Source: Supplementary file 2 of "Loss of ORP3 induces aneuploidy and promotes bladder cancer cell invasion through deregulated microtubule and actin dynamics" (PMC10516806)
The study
The authors ask how the oxysterol-binding-protein-related protein ORP3 acts on chromosome number control, the cytoskeleton and cell invasion in human urothelial and bladder cancer cells, by lowering it with shRNA or adding it back.

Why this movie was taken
It is one of four live recordings, apparently one per condition, used to measure microtubule growth. Cells stably express EB3-eGFP (green), a protein that marks the growing plus ends of microtubules. The four conditions are probably Y235T cells (telomerase-immortalised, from normal human ureter epithelium) with control shRNA or ORP3 shRNA, and UMUC3 bladder cancer cells with empty vector or added ORP3. The files are not individually captioned; from file order this is probably Y235T with control shRNA, but that is unsure. Single panel, 63x objective, 37 °C, one frame every 3 s; printed clock 0 to 120 s; scale bar 2 µm.

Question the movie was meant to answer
How do EB3-marked microtubule plus ends move in this cell, and how fast, for comparison with cells with a different ORP3 level?

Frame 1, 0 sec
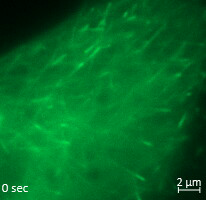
This cell's microtubules are growing at many sites at once, each marked by an EB3-eGFP comet. Microtubules are polar tubes of tubulin that grow and shrink mainly from their plus ends. From other work, EB3 binds freshly added tubulin that has not finished hydrolysing its GTP, and leaves as the lattice matures (PMC7018511). A comet therefore reports growth, its length reflecting growth speed and how long binding sites last; a pausing or shrinking end loses it. Tracking comets will give the growth speed to compare between ORP3 levels, which matters because plus-end dynamics shape both spindle function, and so chromosome number, and cell invasion.

Here dozens of streaks, mostly about 1–2 µm long, are spread through the cytoplasm out to near the cell margin, so the array looks actively growing. Many lie along shared diagonal tracks in the upper part of the cell, while others angle toward the opposite margin. This suggests interphase microtubules fanning outward, probably from an organising centre near the brighter, likely thicker region, though one frame cannot establish direction. Faint lines behind some comets are probably weak EB3 binding along older lattice. The diffuse haze is mostly unbound EB3, including out-of-focus signal. Speed cannot yet be read, and nothing here identifies the ORP3 condition.

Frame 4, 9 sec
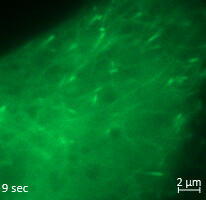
The microtubules keep extending by adding tubulin at their plus ends, and their direction can now be seen: most comets that can be followed move outward, which supports the fanning array suggested earlier. Along the shared diagonal track, one plus end advances about 3 µm in 9 s, roughly 0.35 µm/s, if this is the same comet throughout; nearly all of that advance comes after 3 s, so a second end may have taken over. Several others near the upper and right margins move more slowly, at about 0.1–0.2 µm/s. Ends within one cell therefore seem to grow at different speeds, so a comparison between ORP3 levels will need many tracks.

Other comets fade as new ones appear. Lost EB3 could mean a switch to pausing or shrinkage, but also movement out of focus. Near the lower-right margin, one comet first angles toward the edge and has swung round to run nearly level by 9 s, probably because its microtubule bends. The cell edge barely moves, so this growth remodels the array without visible protrusion.

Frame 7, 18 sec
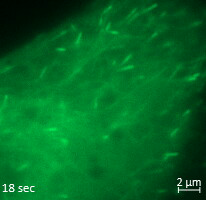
Microtubule growth continues throughout the cell, but individual plus ends now differ in fate. Several that can be followed advance steadily toward the upper margin at about 0.1–0.2 µm/s, and one near the cell centre reaches nearly 0.3 µm/s over the last 3 s, so the earlier 0.35 µm/s looks like the fast extreme. On the shared diagonal track, one end creeps forward less than 1 µm while its EB3 fades. Slowing gives fewer fresh EB3 sites, so this one is probably approaching a pause or shrinkage, though drift out of focus is possible.

Growth paths also bend. Near the top of the cell, neighbouring comets curve and diverge, and beside the lower-right margin one is hooked at 12 s, probably because its microtubule meets resistance at the edge and buckles. Another end at the right margin seems to creep slightly inward, so outward growth is the trend, not a rule.

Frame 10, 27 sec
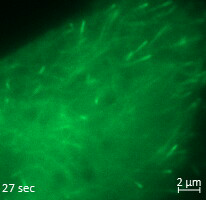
The array is still growing outward, and its plus ends now show how paths are shared. Two neighbouring ends near the cell centre each extend about 1.9 µm in 9 s, or 0.2 µm/s, and keep clear, elongated comets, as steady tubulin addition should. A second EB3 comet brightens behind one of them on the same line, probably another microtubule in the same bundle, or regrowth of a shortened one along it.

Near the upper-left margin, an end first running nearly parallel to the bottom of the field curves outward behind another comet, perhaps guided along that microtubule or bent by resistance.

Direction is also mixed: near the lower-right edge, one fading comet travels inward about 2 µm, strengthening the earlier hint of inward growth there. Its microtubule may have turned back at the edge. Centrally, a comet fades and EB3 reappears in almost the same place, which could mean a pause and restart, a new end arriving, or focus drift.

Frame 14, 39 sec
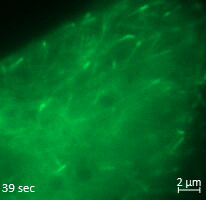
Several plus ends now stop growing while others start, so the array turns over even as its outward trend holds. Of the two ends that grew steadily near the cell centre, one fades after about 30 s. The other keeps about 0.2 µm/s until 33 s, then barely advances as its EB3 dims. Slowing before the comet is lost fits a pause, perhaps followed by shrinkage, better than focus drift alone. The comet behind the first end survives, growing at only about 0.1 µm/s, and veers slightly off its line, which weakens the earlier same-bundle reading.

Toward the upper-left margin, one end covers about 2.3 µm, still near 0.2 µm/s, whereas another already close to the edge slows to about 0.05 µm/s, probably because it meets resistance there. A newly visible end in the upper cell grows at about 0.13 µm/s, and its comet is arched by 39 s, so its microtubule is bending or being steered.

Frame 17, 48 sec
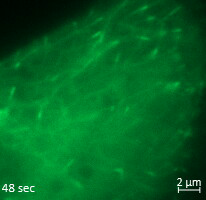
Growing plus ends now run into each other and into the cell edge, and many stop there. In the upper cell, the arched end adds about 1.3 µm in 9 s, a steady 0.15 µm/s, curving round to head for the right margin. It passes a neighbouring end that has barely moved and whose comet is gone by 48 s. That neighbour probably paused or began to shrink; contact with the crossing microtubule might have contributed, but overlap in projection would look the same.

At the lower-right margin, two comets converge into a hook and then fade, and near the upper-left margin one end covers nearly 1 µm in 3 s, slows at the edge and loses its EB3. In other systems, physical barriers can switch microtubules to shrinkage (PMC6035287), which fits here, though shrinkage itself is not visible.

Elsewhere growth continues in both directions. A new comet near the left side advances outward at about 0.1 µm/s, so lost ends are being replaced. On the steep path in the upper cell, a comet led by its inner tip travels about 1.3 µm into the cell in 9 s (0.14 µm/s), so inward growth is not limited to the lower-right edge.

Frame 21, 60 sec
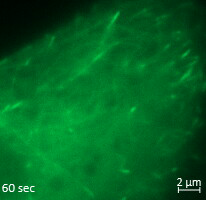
Plus ends near the right margin now turn along the cell edge instead of simply stopping there. A bright group first points almost straight outward, then swings steeply upward between 54 and 60 s; neighbouring comets above also become more oblique. Their microtubules are probably being deflected by the cortex or carried sideways together, perhaps by actin flow, which is not labelled.

Growth rate also changes within single tracks. An end inland of this group adds about 0.5 µm in 3 s, almost halts by 57 s, then seems to advance again, fitting a brief pause that EB3 outlasts. The arched end slows to about 0.1 µm/s and loses its comet by 57 s, so its earlier pace was not sustained.

The inward-growing end on the steep path comes close to the fork of the diagonal track by 51 s. An EB3-rich site at the fork then brightens and barely moves, perhaps where that end meets other microtubules. On the same steep branch another end covers about 1 µm outward in the last 3 s, so this path carries growth both ways, and bursts near 0.35 µm/s recur. Near the left side, a second comet follows another outward, again suggesting a shared path.

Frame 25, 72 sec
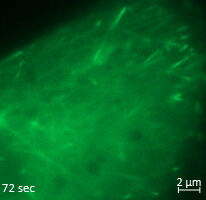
Plus ends in the outer part of the cell now mostly slow or deflect while keeping their EB3, so growth there is hindered but not simply ended. The end on the steeper branch, which had just burst forward, advances only about 0.7 µm in 12 s (0.06 µm/s) while probably still 1–2 µm short of the upper edge, so contact with the cortex need not be what slows it. Its comet stays about 2 µm long and bright; in other cells EB3 sites last only about 2 s (PMC8606533), so tubulin addition has probably slowed without failing. At the upper-left margin another end extends about 1.5 µm alongside the edge (0.13 µm/s), as if guided by the cortex.

Farther inland, a blurred spot sharpens into a comet growing outward at about 0.13 µm/s, probably as its microtubule enters focus. Near the cell centre, an end sharp by 60 s grows outward at roughly 0.15 µm/s, then fades after 66 s.

The group that swung upward at 60 s splays into separate directions by 66 s, which weakens the idea of shared sideways flow and favours individual bending. Below it, a nearly stationary EB3 site brightens and forks, perhaps where several ends overlap.

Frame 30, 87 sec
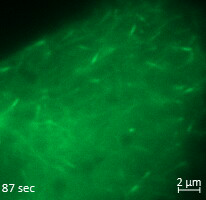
Stalled plus ends now end or turn, while new growth from deeper in the cell replaces them. The slowed end in the upper cell advances little further, dims by 78 s and has lost its EB3 by 81 s without visibly reaching the cortex, so it probably stopped adding tubulin, unless it tilted out of focus.

At the right margin, the forked EB3 site separates into at least two comets, supporting overlapping ends. One shoots outward at about 0.2 µm/s until 78 s, then nearly halts at the edge. Above it, another end curls along the margin into a hook by 84 s, probably because its microtubule bends against the cortex. Nearby, a comet with its bright head facing inward travels about 1.6 µm toward the cell interior in 12 s (0.13 µm/s), the clearest inward growth so far.

An end emerging from the bright region on the left grows outward at a steady 0.15 µm/s, consistent with an organising centre there. Near the lower-right margin, two comets line up by 87 s, probably on a shared path.

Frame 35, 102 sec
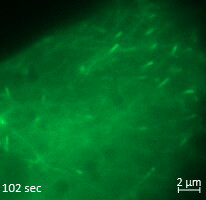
Several ends near the right margin lose EB3 while plus ends farther inland keep advancing. In the upper cell, one end bursts about 1 µm in 3 s (0.33 µm/s), hooks and is gone by 93 s; it is probably about 3 µm short of the upper edge, so its bend is more likely due to something inside the cytoplasm than to the cortex. The inward-growing comet and the curled end at the right margin also fade.

Inland, one end extends outward at a steady 0.2 µm/s from 90 to 99 s, then dims, while a follower veers off its path. Behind them, a long comet brightest at its inner tip probably grows back into the cell at 0.13 µm/s, so inward growth is not confined to the edge.

From 99 s, short, nearly parallel comets toward the right margin stand out more sharply, advancing at roughly 0.1–0.15 µm/s, but their number does not rise. The bright site at the left sharpens over the same seconds, so better focus is the likelier reason than a surge of growth. EB3-labelled lines radiating from that site strengthen the case for an organising centre.

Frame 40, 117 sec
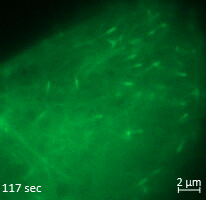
Growth continues in both directions, and an inward-growing plus end now changes course. The inward-running end noted last time lingers as a hook until 108 s. A comet then leaves that place and heads deeper into the cell, about 1 µm from 111 to 117 s (0.18 µm/s). If it is the same end, its microtubule bent without losing growth for long.

Outward growth persists: two neighbouring ends inland of the right margin advance at about 0.13–0.2 µm/s. Another reaches that margin by 111 s, turns parallel to the edge and dims, repeating the cortex-deflection pattern. Below the cell centre, an elongated comet stalls and becomes compact, as expected when tubulin addition slows, although overlap or tilt could also round it.

From 108 s more comets can be counted in the right half of the cell than just before, without a matching gain in sharpness, so focus alone is unlikely to explain them. The rise is modest and could be ordinary fluctuation in how many ends are growing. Most followed ends grew at about 0.1–0.2 µm/s, but this cell alone cannot reveal ORP3's effect.

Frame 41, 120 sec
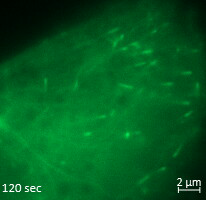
Plus ends are still adding tubulin in opposing directions as the movie ends. In the right half of the cell, three ends near the margin advance about 0.4 µm outward in 3 s (0.14 µm/s). At the lower-right margin, one end pair grows toward the right edge at 0.1–0.15 µm/s, while a comet farther along grows back toward it at a similar pace, so microtubules there probably run antiparallel. The inward-heading end deep in the upper half of the cell creeps on by about 0.3 µm, slower than before. Nearer the centre another comet lengthens at both ends, so its direction cannot be told; two overlapping ends or better focus would do this.

Stalling persists too: the compact comet below the cell centre stays bright but barely moves, so its slowdown was more than a one-frame effect.

Several blurred spots in the upper right sharpen together, so better focus probably adds to the apparent comet number. One comet vanishes as another appears about 1.4 µm ahead; linking them would imply nearly 0.5 µm/s, faster than any clear track, so they are probably different microtubules.

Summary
This cell's microtubule array is rebuilt continuously at its plus ends. EB3-eGFP marks each growing end, and a comet is lost when growth stops or the end leaves focus. From 0 s dozens of ends grow at once, and by 9 s most that can be followed head outward. Inland ends often grow steadily for many seconds (18–33 s), then slow and dim as new comets appear. Near the margin many ends slow, turn, hook or lose EB3 (39–93 s), probably because the cortex resists them, although shrinkage itself cannot be seen without labelled tubulin. Some ends stall or hook 2–3 µm inside the edge, so the cortex is not the only obstacle. A minority grow inward, seen at 18–27 s, 42–51 s and most clearly after 78 s. Lines radiating from the bright region at the left, and comets leaving it outward (about 78–99 s), suggest an organising centre there. The number of comets stays nearly level throughout, so new growth roughly balances loss; a modest rise on the right side from 108 s may be fluctuation, and better focus adds to it at the end. Over 120 s the upper margin draws in by about 0.4 µm while the blurred lower-right margin moves outward by roughly half a micrometre or more. The cell or stage thus shifts slightly, far more slowly than the comets, and no clear protrusion forms.

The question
Plus ends move mainly outward, often along shared or curving paths, and usually at about 0.1–0.2 µm/s (6–12 µm/min) while they advance steadily; averaged over whole tracks, slow phases included, about 0.1 µm/s is typical. Brief bursts reach about 0.33–0.35 µm/s (57–60 and 87–90 s, and 0–9 s if that was one comet), and stalled ends fall to about 0.05 µm/s. In HT-1080 cells EB3 comets average 0.33 µm/s (PMC8606533), so growth here looks slow, though cell type and tracking method differ. Steady outward growth is clearest at 18–33 and 90–99 s, stalling at 60–81 s, and inward growth at 42–51, 78–87 and 111–117 s. The movie therefore partly answers the question: it gives direction and approximate speed for this cell. The 3 s interval makes links between crowded comets uncertain. It cannot show ORP3's effect, because that needs many tracks from matched cells, and the condition here is uncertain.

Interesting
First, some plus ends grow toward the cell interior (42–51, 78–87, 90–99, 111–117 s). In 3T3 fibroblasts only 8 of 1148 tracks near the margin did so (PMC6698575), so this may be unusual. Their microtubules may have turned back at the cortex or started away from the organising centre. I am fairly sure of the direction, but not the origin. Tubulin imaging and regrowth after nocodazole washout would separate these.

Second, one end in the upper cell, 1–2 µm short of the edge, barely advances from 60 to 72 s yet keeps a 2 µm comet. Tubulin may still be added while the microtubule is pushed back or buckles, so comet speed would underestimate growth. Delayed EB3 loss is a weaker explanation if sites last about 2 s, as in other cells (PMC8606533); overlapping ends could look the same. I am moderately sure of the mismatch. Photobleached marks on labelled tubulin would measure backward movement, and actin or myosin inhibition would test its source.

Third, successive comets reuse paths (27, 60 s), and the steep branch of the forked track carries growth inward (42–51 s) and outward (57–60 s). Older microtubules may guide new growth, even in antiparallel bundles, a tentative reading since one path comet later veered off. Super-resolution tubulin imaging and depletion of microtubule–actin linkers would test it.

